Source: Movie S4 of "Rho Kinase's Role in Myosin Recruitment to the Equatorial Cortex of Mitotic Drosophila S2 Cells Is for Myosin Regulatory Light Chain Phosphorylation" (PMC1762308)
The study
The authors use cultured Drosophila S2 cells to test how phosphorylation of the myosin II regulatory light chain (RLC), and the kinase Rok (Rho kinase), relate to where myosin II is found during mitosis and to cytokinesis. They express GFP-tagged wild-type or mutant RLC and deplete chosen proteins by RNAi.

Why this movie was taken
It shows a cell with the wild-type RLC (RLC-T20S21-GFP) treated with dsRNA against Rok for 5 days, for comparison with Rok-depleted cells expressing a phospho-mimic RLC. Green is RLC-GFP, reporting myosin II; red is mRFP-alpha-tubulin, reporting microtubules. Single panel, live epifluorescence, 100x objective, filmed from metaphase onward. Images were taken every 20 s; the file has 146 frames, so about 48 min if each frame is one time point. No clock or scale bar is visible in the first and last frames. Part of a neighbouring cell is visible at the left edge.

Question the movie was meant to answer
In a cell treated to deplete Rok, where is the wild-type myosin light chain over the course of mitosis, and what does the cell's shape do?

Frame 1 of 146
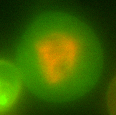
Myosin II is the motor that contracts cortical actin, and its regulatory light chain (RLC) acts as its switch: phosphorylation at T20/S21 lets the motor assemble into filaments and pull. Rok is a major kinase for these sites, both directly and by inhibiting myosin phosphatase. In normal S2 cells, myosin II leaves the polar cortex at anaphase and gathers at the equator, where signals from the spindle activate Rho, and the resulting ring constricts the cell. This experiment asks whether wild-type RLC can still reach the cortex and drive furrowing after five days of Rok dsRNA.

The cell is in mitosis, before anaphase as far as the frame shows. It is rounded, and its tubulin is concentrated in a compact central spindle array with no furrow. The array looks roughly triangular, with three tubulin-rich corners, suggesting a multipolar spindle, although out-of-focus light blurs its poles. Extra centrosomes from an earlier failed division could explain that, but S2 cells also form multipolar spindles without treatment. RLC-GFP fills the cytoplasm, with no bright cortical rim, so most myosin II appears to be off the cortex. That fits reduced RLC phosphorylation, but one pre-anaphase frame cannot show whether recruitment will fail. The neighbour holds a bright RLC-GFP clump, possibly aggregated myosin.

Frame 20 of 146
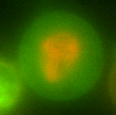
The cell is still held before anaphase, with its spindle standing at nearly full size. Over about six minutes the three tubulin-rich corners persist with only slight shifts, so a multipolar spindle now looks more likely than a momentary blur. Its poles do not separate and the cell does not elongate. The spindle checkpoint is probably still blocking anaphase while chromosomes find stable attachments, though chromosomes are not labelled here.

RLC-GFP stays spread through the cytoplasm, with no lasting cortical rim. The cell nevertheless stays round, so holding this shape does not require visible cortical enrichment of myosin II. In other work on S2 cells, moesin stiffens the mitotic cortex, which could contribute here. Equatorial recruitment remains untested until anaphase.

The neighbour's RLC-GFP clump spreads and its rim sharpens only briefly, so the clump is less clearly a stable aggregate than I suggested; focus or cell movement could explain both.

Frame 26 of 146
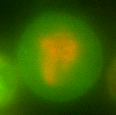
The cell remains before anaphase for another two minutes. Its three-cornered spindle keeps its overall layout, and the cell neither elongates nor furrows. The arm nearest the neighbour's side looks slightly narrower and more distinct from the opposite corner. Small pole movements or spindle tilt could produce this, as motors and microtubule turnover keep adjusting a spindle even while its size holds steady, but the change is too small to call pole separation.

RLC-GFP still fills the cytoplasm without a bright cortical rim, so myosin II shows no sign of early recruitment. The slightly stronger signal on the side facing the neighbour is probably partly that cell's out-of-focus light, and should not be read as local myosin accumulation.

The neighbour's bright RLC-GFP region fades steadily as its visible edge recedes, which favours the cell moving out of view or focus over its myosin dispersing.

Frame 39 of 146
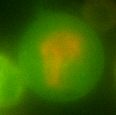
The cell is still before anaphase about four minutes later, judging by its shape and spindle: it stays round, and its three-armed tubulin array keeps its layout without clear pole separation. The array does change gradually. Its corners soften, the long arm becomes broader and more even, and its tubulin signal weakens relative to the cytoplasm. Microtubules may be reorganising as the spindle tilts or its fibres turn over, but focus drift and mRFP bleaching could give the same softening, so I would not call this spindle disassembly or anaphase onset.

RLC-GFP remains diffuse, with neither an equatorial band nor a cortical rim. Myosin II therefore still shows no visible recruitment, although Rok's role at the equator is untested until the cell exits metaphase.

The neighbour's RLC-GFP-rich edge brightens briefly, then advances back toward this cell, so my earlier reading of it as simply moving away was wrong. Its edge is probably motile, and overlapping out-of-focus light still complicates the cortex on that side.

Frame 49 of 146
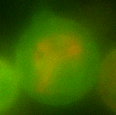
The cell is probably entering anaphase. Until about frame 44 one small region poor in both RLC-GFP and tubulin sits between the third corner and the corner opposite the long arm, where chromosomes held at metaphase would exclude cytoplasmic protein. By frame 49 it has widened into an arc along the line joining those two poles and is beginning to part. The tubulin-poor gaps opening between the spindle arms fit chromosomes starting toward their poles. The contrast is only a few percent and chromosomes are unlabelled, so the onset, near 15 to 16 min, is an inference.

The spindle itself opens modestly: the end of the long arm swings outward, ending about a tenth farther from the opposite corner. Motors sliding microtubules apart, or pulling on asters, could produce this, with tilt adding to it. All three corners persist, which strengthens the multipolar reading.

RLC-GFP stays diffuse, with no equatorial band and no furrow. The cell is slightly less circular, with a dim shoulder more evident on its upper side, but this is not clear elongation and could be thin spread cytoplasm or another cell out of focus. If anaphase has begun, myosin II recruitment should become testable over the next few minutes.

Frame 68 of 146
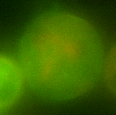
The chromosomes have probably separated, so this is the test of equatorial myosin recruitment, and no ring forms. The RLC-poor region divides into two patches that move toward the third corner and the corner opposite the long arm. Their spacing grows from about 0.15 to 0.4 of the cell's diameter by frame 62, roughly four minutes. This looks like anaphase chromatid movement seen by exclusion of RLC-GFP, although chromosomes are not labelled. Those two poles part by only about a tenth, so most of the movement is chromosomes travelling to poles with little spindle elongation. No patch clearly travels to the long arm's pole, so how the third pole is used is uncertain.

The spindle loses microtubules meanwhile. The third corner blurs, the long arm narrows to a fading streak, and tubulin rises across the cytoplasm, which suggests polymer releasing free tubulin as the cell exits metaphase; bleaching alone would not produce that rise. The brightest remaining tubulin ends up inward of the separated patches, so it is no longer a measure of pole spacing.

RLC-GFP stays cytoplasmic and the cell stays round and unfurrowed; at most the margin sharpens at one spot late on. Cells with phosphorylatable RLC and normal Rok gather myosin at the equator within minutes of anaphase, so this delay fits effective Rok depletion, though a multipolar spindle could also weaken the equatorial signal.

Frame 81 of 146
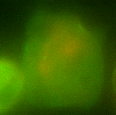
The cell is losing its mitotic roundness as it leaves mitosis, with its probable chromosome masses already apart and no equatorial furrow. Over about four minutes its lower margin flattens and squares off, and dim bulges extend at the upper side and beyond the dent described below. The cortex is probably relaxing and deforming unevenly as mitotic stiffness falls, while reattachment to the substrate could add to the flattening.

The two RLC-poor areas stay on opposite sides of the cell. The tubulin resolves into two broad masses, with one lying between these areas and the other beside the plane midway between them toward the neighbour. That position suits midzone-like bundles left between separated chromosomes better than polar asters, although remnants of the old spindle arms are also possible.

RLC-GFP stays mostly cytoplasmic, but a short cortical streak grows at the margin away from the neighbour and persists as the edge there dents inward. It lies fairly near the plane between the two RLC-poor areas, about where a ring would be expected. It could be slight local myosin recruitment, or a membrane fold between bulges seen edge-on. It is weak and one-sided, so it is not an organised contractile ring.

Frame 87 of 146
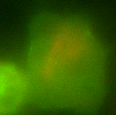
The cell is still reshaping without furrowing, while microtubules remain between its separated RLC-poor areas. Over two minutes the tubulin mass nearer the neighbour draws out into a longer, straighter streak, as the opposite mass broadens and loses its compact core. The streak runs roughly along the plane between the two RLC-poor areas, so it may be a row of midzone-like bundles in a disorganised late-mitotic array, or a surviving spindle arm; tilt or focus could contribute. Two separating asters are not apparent.

RLC-GFP remains mostly cytoplasmic. Its cortical streak at the dent shrinks to a small spot, still fairly near that plane, and a second thin streak sharpens on the opposite margin, near the base of the dim upper bulge. The second sits away from the midplane, closer to the level of one RLC-poor area. These could be small myosin-enriched cortical patches left or recruited despite the Rok dsRNA, or folds seen edge-on. Neither margin cuts deeply inward and the pair is not aligned across the equator, so they do not amount to a contractile ring.

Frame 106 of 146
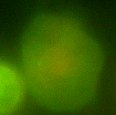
The cell is settling into one undivided mass as its remaining microtubules gather centrally. Over about six minutes the long tubulin streak shortens and fades while the broader mass moves to the cell's centre, leaving one diffuse patch. This probably reflects disassembly of the late-mitotic array, and the patch could be remaining midzone-like bundles; focus drift could add to the blur. In the upper part of the cell, one RLC-poor area persists as a rounded dim zone, as a reforming nucleus would look, while the other becomes hard to follow.

The upper bulge fills with cytoplasm and joins a smoother outline, as if pressure and cortical tension were evening out. The lower corners round off too, leaving a shallow inward bend on the side away from the neighbour, with no matching indentation opposite.

RLC-GFP stays cytoplasmic. Its margin streak near the neighbour fades first, and the one at the dent disappears as the dent flattens, which favours folds over stable myosin patches. A small internal RLC-GFP spot, already present for several minutes, persists beside the tubulin; that makes an aggregate more likely than a passing surface fold. No equatorial myosin band forms, consistent with effective Rok depletion.

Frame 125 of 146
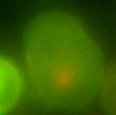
The cell stays undivided while its remaining microtubules gather into a single compact focus. Over about four minutes the diffuse tubulin patch tightens and shifts toward the lower part of the cell, then holds its place for two more. Its signal above the surrounding cytoplasm about doubles, so microtubules are probably being bundled or nucleated there, perhaps as a midzone remnant or around one or more clustered centrosomes; focus may add to the sharpening. A rounded area poor in both RLC-GFP and tubulin persists in the upper part of the cell, consistent with a reforming nucleus. A single focus at this stage therefore does not argue against an earlier anaphase.

The cell also lengthens and narrows toward its upper end, and its earlier side indentation smooths out. The tubulin focus sits in the broader part with no cleft beside it, so this looks like slow cortical reshaping rather than furrowing.

RLC-GFP remains cytoplasmic. Its internal spot fades, and a short streak returns on the margin facing the neighbour as that edge straightens. This could be a small patch of cortical myosin or a fold. The opposite margin is only beginning to sharpen and does not constrict, so there is still no contractile ring.

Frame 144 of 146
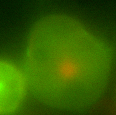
The cell nears the end of the recording undivided, its cortex spreading outward more than it pinches. Over about six minutes its side away from the neighbour bulges out, and dim cytoplasm fills the gap toward the neighbour, probably through low cortical tension and renewed spreading, though the two cells' blurred light overlaps there. The tubulin focus stays single and compact, still strengthening, and drifts toward the cell centre. Rounded RLC-poor areas now stand out on opposite sides of it, one nearer the neighbour-facing margin and one beyond the focus, with a smaller one near the opposite margin. They could be nuclei sharing one cytoplasm, with the focus a midzone remnant or clustered centrosomes between them; vacuoles remain possible without a DNA label.

RLC-GFP remains mostly cytoplasmic, yet the small streak facing the neighbour persists for the whole interval, beside a longer line of tubulin running just inside the same margin. Microtubules may be lying along that cortex, though an edge-on membrane would brighten both signals. A fainter RLC-GFP streak is also present on the opposite upper margin, where the outline bends in. Their persistence makes weak local myosin recruitment plausible, although folds remain possible. The indentations stay shallow and the tubulin focus lies below the line joining them, so there is no effective ring, consistent with Rok loss.

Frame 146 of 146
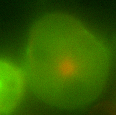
The cell ends the recording as one undivided body, and almost nothing changes over these last 40 seconds. The single tubulin focus stays compact between rounded RLC-poor areas, and its small shift is partly shared by the neighbour, so it is mostly frame movement rather than transport. The opposite upper margin straightens slightly and its faint RLC-GFP line reads a little longer, while the streak facing the neighbour dims slightly. These changes are close to flicker, and neither edge moves inward, so any myosin II there is not producing effective constriction.

Over the whole movie, wild-type RLC stays mainly cytoplasmic, with only weak streaks at the margin, while the cell loses its roundness and deforms without furrowing. An RLC-poor region, probably the chromosomes, split in two and its halves moved apart, so the cell most likely passed through anaphase and exited mitosis without building a ring. That is what poor RLC phosphorylation after Rok depletion would probably cause. The probably multipolar spindle, which elongated little, could also have weakened the equatorial signal, and this movie alone cannot separate the two.

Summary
Rok normally promotes RLC phosphorylation, allowing myosin II to assemble and, at anaphase, gather at the equator and constrict the cell. In this Rok-dsRNA-treated cell, no effective ring forms in about 48 min.

From 0 to about 13 min (frames 1–39) the cell stays round around a three-cornered, probably multipolar spindle, with RLC-GFP diffuse in the cytoplasm. At about 15–16 min (frames 47–50) a small RLC-poor region between two poles, probably the chromosomes, splits, and its halves move apart to about 0.4 of the cell's diameter by 20 min (frame 62), while those poles part by only about a tenth. Spindle tubulin falls and cytoplasmic tubulin rises. By about 27 min (frame 81) the cell has lost its roundness, with a flattened lower margin and uneven bulges, and tubulin lies mainly between the RLC-poor areas. By 35 min (frame 106) one diffuse central patch remains, which tightens into a single compact focus by about 39 min (frame 117) and goes on strengthening. Weak RLC-GFP streaks come and go at the margins, and shallow indentations form and smooth out. The cell ends undivided (frame 146).

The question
Wild-type RLC-GFP stays mainly cytoplasmic throughout: it forms no cortical rim while the cell is round and no equatorial band after the probable anaphase. Faint marginal streaks last several minutes at a time (about frames 70–100, and from about frame 121 to the end) and could be weak recruitment or membrane folds. They are only about a tenth as bright again as the cytoplasm, whereas in the companion movie of wild-type RLC with Rok intact the furrow outshines the cytoplasm. The cell goes from round to irregular, bulges and reshapes without a deep furrow, and remains one body.

The movie answers the question well for shape and overall RLC location; anaphase timing is inferred from RLC exclusion, because chromosomes are unlabelled. The result fits Rok loss. In the companion movies a cell with non-phosphorylatable RLC also reshapes without a ring, and a Rok-depleted cell with phospho-mimic RLC builds one and furrows, which points to RLC phosphorylation. Single cells without a depletion measurement still cannot establish cause, and this cell's multipolar spindle is a further possible contributor.

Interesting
1. The spindle looks three-cornered for at least 16 min (frames 1–49), yet the RLC-poor region visibly splits toward only two of the poles. Extra centrosomes, perhaps from an earlier failed division, could explain the third pole, but S2 cells can be multipolar without treatment. Multipolarity is moderately likely; how chromosomes used the third pole is unclear. Centrosome and DNA labels, compared across control and Rok-depleted cells, would test it.

2. Microtubules end in one compact focus between rounded RLC-poor areas (frames 135–146). The areas are probably nuclei sharing one cytoplasm after failed cytokinesis, and the focus a midzone remnant or clustered centrosomes; the cell with non-phosphorylatable RLC also ends with a tubulin concentration beside dim round areas. Confidence is moderate for nuclei, low for the identity of the focus; vacuoles remain possible. Midzone kinesin, centrosome and histone markers would distinguish these.

3. RLC-GFP streaks recur near similar margins without deep ingression, and the one at the dent (frames 76–88) sits fairly near the plane between the separated RLC-poor areas. Residual Rok, or another kinase, could recruit a little myosin too weak to constrict. Confidence is low to moderate, since folds remain possible and the cell with non-phosphorylatable RLC has edges of similar contrast. Confocal imaging with a membrane marker, phospho-RLC staining and Rok immunoblotting would test this.

